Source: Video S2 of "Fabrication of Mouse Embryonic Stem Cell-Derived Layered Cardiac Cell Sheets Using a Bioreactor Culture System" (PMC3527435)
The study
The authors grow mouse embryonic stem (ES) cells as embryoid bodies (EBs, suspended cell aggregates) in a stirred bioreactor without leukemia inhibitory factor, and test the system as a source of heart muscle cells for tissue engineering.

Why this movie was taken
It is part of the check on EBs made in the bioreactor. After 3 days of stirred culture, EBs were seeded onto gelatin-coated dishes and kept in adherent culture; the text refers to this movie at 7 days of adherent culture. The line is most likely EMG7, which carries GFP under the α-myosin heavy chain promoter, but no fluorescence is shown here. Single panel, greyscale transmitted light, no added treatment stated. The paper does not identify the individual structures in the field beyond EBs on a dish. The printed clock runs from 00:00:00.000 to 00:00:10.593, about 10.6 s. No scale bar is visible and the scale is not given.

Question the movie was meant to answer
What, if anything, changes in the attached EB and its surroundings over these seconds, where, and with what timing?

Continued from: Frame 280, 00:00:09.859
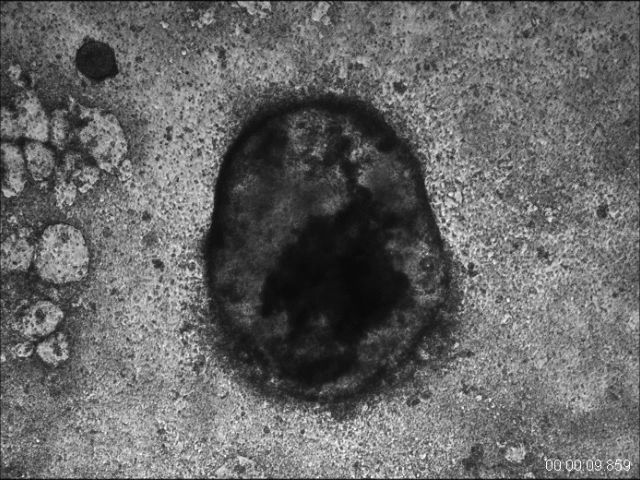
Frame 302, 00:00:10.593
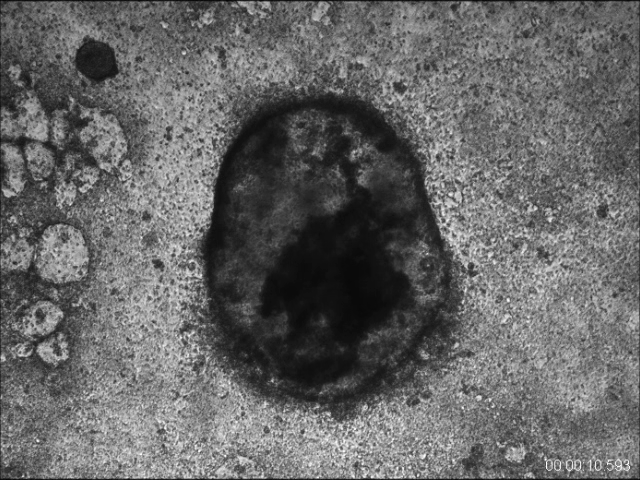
The embryoid body rests through 10.500 s and begins another beat in the last recorded frames. At 10.593 s it is about 40 percent contracted, and the order is the familiar one: tissue on the flank beside the strand has covered about 80 percent of its travel, the dense mass about 40 percent and the flank facing the cyst-like compartments about a third. The translucent patch has hardly changed.

The recording ends before the peak, but the pattern matches the rising phase of earlier beats, so it is very probably the same coupled cells firing again. It brings the count to eight complete contractions, a relaxation at the start and this truncated onset, with onsets 1.1 to 1.25 s apart, about 51 per minute. Such a steady, spontaneous, all-or-none rhythm is what cardiomyocytes in an embryoid body would produce, and the body's ten days of differentiation allow for them; their identity and exact position remain unproven without a marker.

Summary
This embryoid body, about ten days into LIF-free differentiation, is a thick attached mound with a dense mass inside more translucent tissue and a continuous cell carpet around it. It beats spontaneously and almost regularly. The recording opens in a contraction that peaks near 0.14 s. Eight complete beats follow, strongest near 1.27, 2.33, 3.60, 4.77, 6.05, 7.20, 8.38 and 9.53 s, and another is starting at 10.59 s. Each shortens the tissue in about 0.1 s, relaxes most of the way in a further 0.1 to 0.2 s, and leaves a slow recoil of about half a second.

The dense mass moves most, toward the broad end of the body, by about 0.6 percent of the body's width. Tissue at the narrow end moves the opposite way and the flanks move inward. In such bodies generally, mesoderm yields cardiomyocytes whose pacemaker currents and calcium release trigger actomyosin shortening, spread by gap junctions, while passive neighbours are pulled along. That is the most likely explanation here, although no marker is shown.

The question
What changes is the position of the body's interior, in repeated, fully reversible contractions. Onsets come every 1.1 to 1.25 s, on average 1.18 s, or about 51 per minute. Images are about 0.1 s apart, so this spread is close to the timing error and the rhythm may be steadier than it looks. All complete beats have nearly the same strength.

The rim deforms by only about a tenth as much as the mass. The carpet next to it shows a faint flicker in step with the beat, out to roughly one sixth of the body's width, which could be slight pulling or light bent by the moving mound. Farther carpet, the cyst-like compartments and the small aggregate do not take part. Coherent motion confined to the body, absent when resting moments are compared, rules out stage drift or compression as the source of the beat. A small nudge near 2.9 s shifts the whole field and is not biological.

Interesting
1. The contraction does not start everywhere at once. In beats caught while rising, tissue on the flank beside the dark strand has covered about 70 to 85 percent of its travel while the dense mass has typically covered 30 to 55 percent and the flank facing the cyst-like compartments about a third. At one later moment the near side of the mass has almost caught up while the far flank still lags. A pacemaker region near the strand with spreading excitation could explain this; so could a heavy, stiff mass lagging mechanically. High confidence in the order, low in the cause. Fast calcium or voltage imaging with α-MHC-GFP would separate them.

2. The rim and carpet barely yield although the interior moves clearly. Contractile tissue running across or around the middle would squeeze the flanks inward and push the ends outward, with passive tissue and anchorage to the dish absorbing the strain. Moderate confidence in the pattern, low in the arrangement of fibres. Confocal sections stained for troponin or α-actinin would test it.

3. The rate is in the range reported elsewhere for purified mouse ES-derived cardiomyocytes, about 43 per minute [PMC4575154]. In that study, raising HCN4 roughly doubled the rate. Whether this body is paced mainly by the same current is unknown; ivabradine and isoproterenol on longer recordings at controlled temperature would show it.

4. Rounded translucent compartments cluster in the carpet away from the body, and a compact dark aggregate sits nearby. They could be fluid-filled epithelial cysts or thin patches, and a poorly spread second body. Their presence and stillness are clear, their identity unknown. Endoderm, polarity and viability markers would identify them.

